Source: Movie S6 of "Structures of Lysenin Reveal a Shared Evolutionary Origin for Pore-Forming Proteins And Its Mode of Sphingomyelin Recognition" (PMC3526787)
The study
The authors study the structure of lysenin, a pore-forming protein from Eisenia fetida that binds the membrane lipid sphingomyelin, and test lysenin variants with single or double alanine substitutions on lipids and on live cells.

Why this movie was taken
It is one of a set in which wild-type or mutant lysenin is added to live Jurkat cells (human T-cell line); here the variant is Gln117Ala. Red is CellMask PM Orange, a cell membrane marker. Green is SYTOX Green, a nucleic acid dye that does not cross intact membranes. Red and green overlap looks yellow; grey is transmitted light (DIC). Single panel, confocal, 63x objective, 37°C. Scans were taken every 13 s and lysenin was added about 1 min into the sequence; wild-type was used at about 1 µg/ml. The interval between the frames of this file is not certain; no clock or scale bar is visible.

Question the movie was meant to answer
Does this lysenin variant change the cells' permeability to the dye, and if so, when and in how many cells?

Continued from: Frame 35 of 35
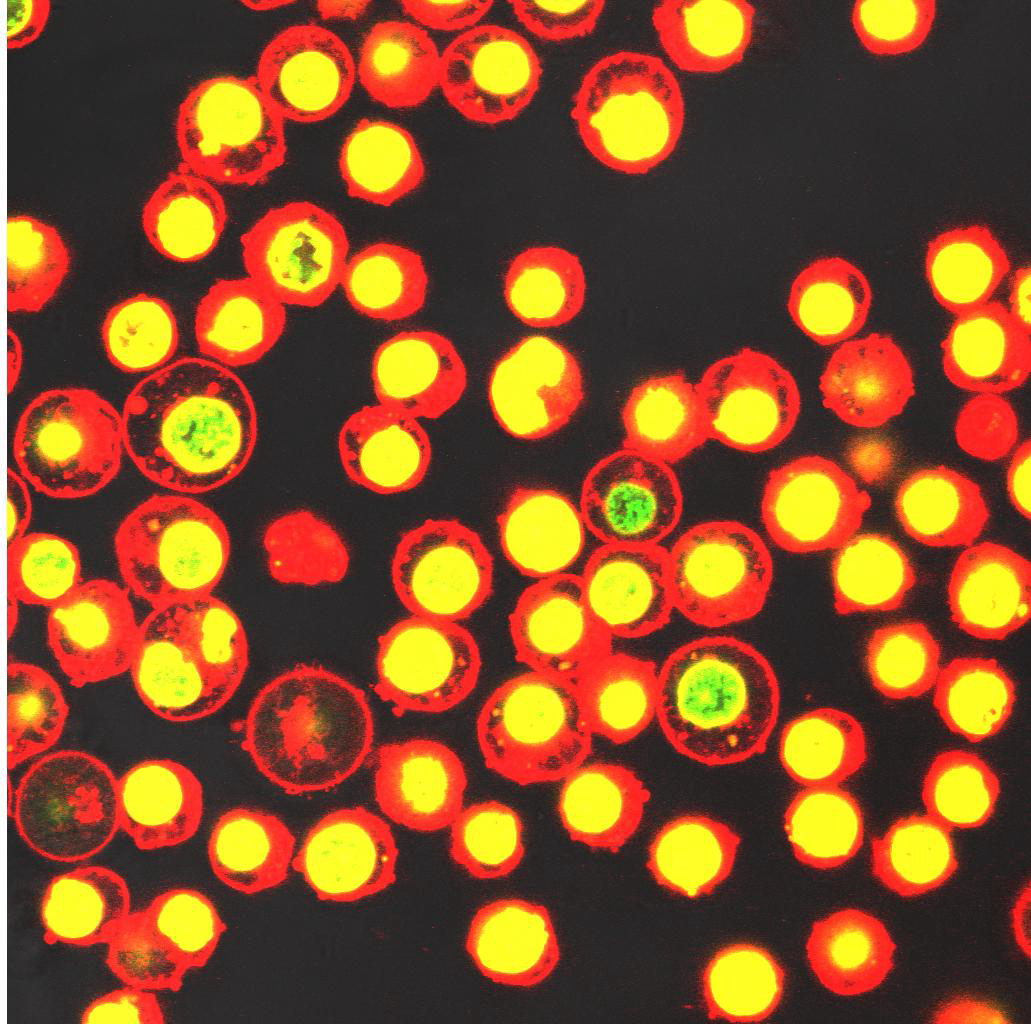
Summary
Lysenin binds sphingomyelin in the outer leaflet; in other work nine monomers assemble into a ring that inserts as a β-barrel pore [PMC4823867]. Here only the outcome is visible: SYTOX reaches nuclear DNA once the plasma membrane fails. Jurkat cells begin with thin, fringed CellMask rims and faint nuclear SYTOX (frame 1). Loose cells shift around frame 3, probably at toxin addition, and the first nucleus brightens at frame 4. About ten cells are filled by frame 6, 35 of 65 by frame 10, and 50 of 70 by frame 15; at frame 35 one slowly leaking holdout and one hazy cell remain. Many cells swell and smooth first, consistent with ion leak and water entry. CellMask then usually floods internal membranes, SYTOX fills the nucleus within a few frames, and many nuclei contract. No filled cell returns to dark. A few dim later while CellMask stays flooded, probably because their nuclei blur out of the optical section, and DNA-bound dye would hide resealing. If every scan was kept, the movie lasts about 7.4 min, but the interval is uncertain.

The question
Yes. After probable addition of Gln117Ala lysenin, SYTOX entry begins around frame 4, passes half the cells by frame 10, and reaches nearly all by frame 35. Frames 1, 6, 10, 20 and 35 show this best. The answer is clear for whether permeability changes and in how many cells, but partial for when: no clock is visible, and frame 3 would fall at 26 s at 13 s per scan, earlier than the stated 1 min. Three sibling movies are also disturbed at frame 3, which supports addition there. Cells drifting in and out make the counts approximate. Among the sibling movies, identified by file order, probable wild-type reaches half its final SYTOX area by frame 4 and two other single mutants by about frame 7, against frame 10 here; in the probable double mutant most cells stay dark to frame 39. Gln117Ala therefore seems slower than wild-type but not inactive, provided dose and interval match, which is not stated for the mutants. The double mutant also argues against imaging or dye alone causing the failure, but none of these movies proves that pores, rather than other membrane damage, admit the dye.

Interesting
1. Dark cells widen by about 10–35% and smooth before SYTOX entry, whereas cells in the nearly inactive sibling keep their size and fringes for over thirty frames. The central holdout stays swollen until frames 33–34. Early lesions may pass ions but too little dye. Fairly sure of the swelling, although a refocus at frame 4 adds to its first step; unsure of the cause. Test with calcium or sodium indicators, volume imaging in z-stacks, and osmotic protectants.

2. Many nuclei narrow by about 10–16% around failure, and in slow cells this starts before the steep SYTOX rise (central holdout, frames 25–33), whereas one in the upper cluster stays wide at first with dye at its edge (frame 25). Lysenin lets calcium into other cells [PMC7914786] and divalent cations compact chromatin in permeabilised cells [PMC3694102], so ions may act before dye does. Sure of the contraction, unsure of its cause. Test with a histone reporter while varying external calcium and magnesium.

3. Cells toward one side fail earlier (rank correlation about 0.4 in 62 tracked cells), while late cells concentrate in touching groups on the other side and in the centre. This could reflect a toxin gradient, shielding at contacts, or cell differences in sphingomyelin. Sure of the trend in this field, low confidence in any cause. Test with premixed toxin, sparse and dense cultures, and non-lytic sphingomyelin probes.

